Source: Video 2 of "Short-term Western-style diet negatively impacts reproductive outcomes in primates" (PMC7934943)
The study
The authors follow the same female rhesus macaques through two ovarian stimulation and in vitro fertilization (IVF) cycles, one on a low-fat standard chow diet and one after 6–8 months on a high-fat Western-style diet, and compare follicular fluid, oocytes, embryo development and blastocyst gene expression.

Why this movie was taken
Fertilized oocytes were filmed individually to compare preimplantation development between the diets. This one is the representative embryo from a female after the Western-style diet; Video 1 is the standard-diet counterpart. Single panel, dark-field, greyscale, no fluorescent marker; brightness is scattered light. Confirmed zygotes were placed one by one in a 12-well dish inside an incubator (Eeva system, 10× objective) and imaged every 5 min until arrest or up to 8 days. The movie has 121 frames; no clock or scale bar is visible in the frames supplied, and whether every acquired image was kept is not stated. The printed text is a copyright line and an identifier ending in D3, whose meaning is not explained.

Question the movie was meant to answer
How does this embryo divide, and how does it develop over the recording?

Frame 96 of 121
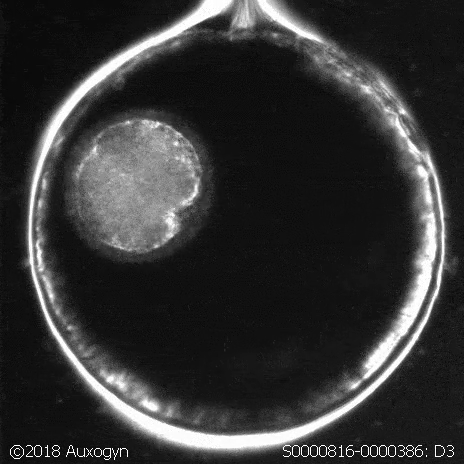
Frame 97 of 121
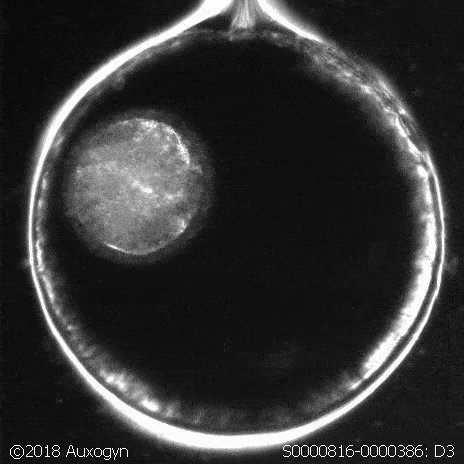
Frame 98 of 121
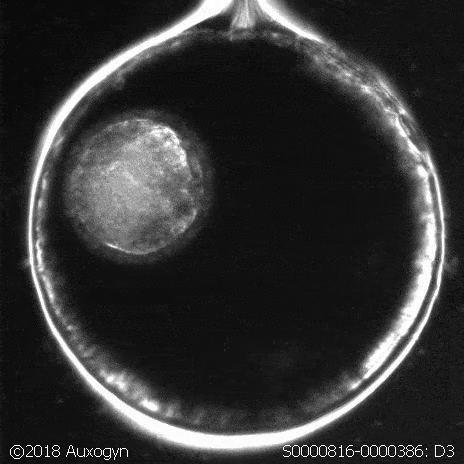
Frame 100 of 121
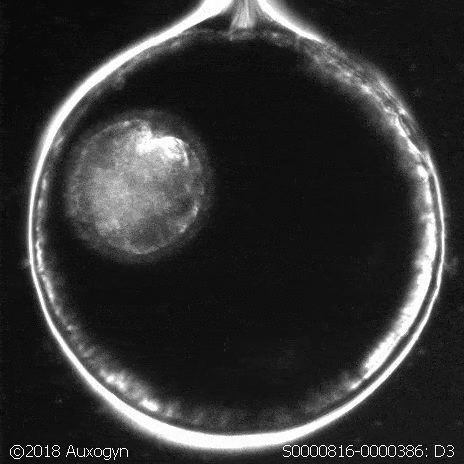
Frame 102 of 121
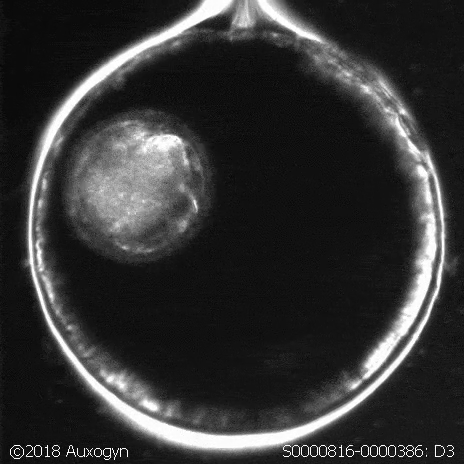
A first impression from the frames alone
The apparent division plane changes orientation by tens of degrees within a few frames of the first furrow. Seen: at frames 96-97 the deep notch, the opposite shallow dent and the bright seam lie along one oblique line across the cell. From about frame 102 the lasting landmarks (the cleft with its bright knot, and the far-side streak) lie along a line tilted the other way. The coarse cortical granules and the cap forming among them hold their place through frame 98, so simple in-plane rotation of the whole cell does not easily explain the loss of the seam. Inference: either the first furrow regressed and a different plane was stabilised, a second spindle axis specified another plane, or completed daughters rolled past each other out of the focal plane. The first two would bear on ploidy; the third would be harmless. The notes describe the seam and the later streak but do not test whether they are the same plane.

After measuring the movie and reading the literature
Monkey egg's dividing line seems to swing
The dividing line in one monkey embryo seems to swing by about 50–60 degrees, but no turning was measured in the picture plane, and the source paper already calls this embryo a one-cell-to-four-cells division, which would give lines in several directions.

What cannot be tested comes first: this movie has one focal plane and no nuclear, membrane or spindle label, so cell number, spindle number and ploidy are not shown. The test I first relied on, lines of opposite tilt in the same frame, is not specific: 10 of 28 frames here, but also 15 of 51 in the normally dividing control.

A fertilized egg normally splits along one plane. The first reader saw this macaque zygote start a furrow along one line and end with landmarks along a line tilted the other way. The landmarks are real. A notch opens at frame 95, deepens at 96, and at 97 a bright seam crosses the cell, falling to the right by about 17° overall and 30° in its core. By frame 100 the seam is at background. From 102 a streak at lower left and a cleft at right persist, and the line joining them rises by about 32°: an apparent change of 50–60° in one embryo.

No turn in the image plane accounts for it. Tracking inside the cell gives about -1° in total from frames 96 to 102, and the same method reads a synthetic 5° turn as 3.8°. Rolling out of plane stays possible. Nor is one later plane established. The lasting cleft lies about 30 pixels from the first notch, and the stretch between cleft and streak has no clear ridge on average, although it gains some late, which favours the first reader. A further notch opens at the top at frames 99–104 and then fades. Granules are a poor reference, because the rim pattern is already scrambled by frame 97.

The source paper labels this embryo a one-to-four-cell multipolar division with four arrows. They lie within about 10° of four sites found here, but I had seen the figure, and other dents carry no arrow, so this is agreement, not an independent test. I give several furrows 55%. Two daughters rolling and shedding fragments, as in human embryos, gets 30%; regression and replacement 10%. The control keeps one two-cell line for about 100 frames, then shifts.

Direct division into three or four cells is known in cattle and humans and reviewed for rhesus. Only the order of the furrows in one embryo is left over, and a furrow hidden by focus would look the same. Labelled membrane, spindle and chromatin in 3D would decide it.

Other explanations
1. Two completed daughters rolling or deforming out of the image plane, with fragments (about 30%). For: granules move inward, fragment-like rims at lower right, rolling followed by fragments is described in human embryos, the control pair also shifts, and opposite-tilt line pairs occur in a bipolar embryo. Against: a further top notch, no continuous turning of the seam, the authors' count of four. A z-stack would decide it; none exists.
2. First furrow regressed and another plane replaced it (about 10%). For: seam gone by frame 100; late ridge along the second line. Against: the cell never becomes smooth again; dark clefts persist near the first notch. Not testable in one focal plane.
3. Focus, in-plane rotation or splicing (about 5%). Against: zero well shift, stable sharpness, no measured rotation, zona correlation 0.80–0.94. A local focus change of the embryo alone is not excluded.
4. Second spindle axis: a possible cause inside the best explanation, not separable without chromatin and spindle images.

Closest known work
Nearest: PMC7934943 (source; passages and figures opened). Same embryo, same division, called 1:4 multipolar. Left over: only the order in which furrows appear in one focal plane.
PMC9528162 (passages opened): bovine zygotes dividing directly into three or four cells with whole-genome segregation errors; more than one spindle proposed for several embryos. Different species; has genetics; the passages read describe no turning plane.
PMC5575028 (passages opened): human tripolar mitosis with three furrows, and arrest.
PMC11180787 (passages opened): human instant direct cleavage into three or four cells, 4 of 922 giving usable blastocysts; outcome data.
PMC10875028 (review, passages opened): summarises rhesus multipolar divisions, fragments, chaotic aneuploidy (Daughtry 2019); PMC6396419 itself could not be read.
PMC6521525 (passages opened): human blastomere movement after first cleavage, including 'twist-and-crumble'; nearest to the harmless rival.

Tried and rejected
Coexisting opposite-tilt lines as proof of several furrows: rejected as unspecific, 15 of 51 control frames. Line filter on the control: too local to give a stable plane angle. Polar granule correlation as a rotation clock: correlation falls to 0.28 at 96–97. Outer-contour threshold map: ambiguous where the zona is bright. Continuous ridge along the later line: not above random lines on average, higher late. Chance test for the Fig. 5C arrows: not blind, so not used as proof. The searches run brought up no paper on a plane that changes orientation during first cleavage; they cannot prove absence.

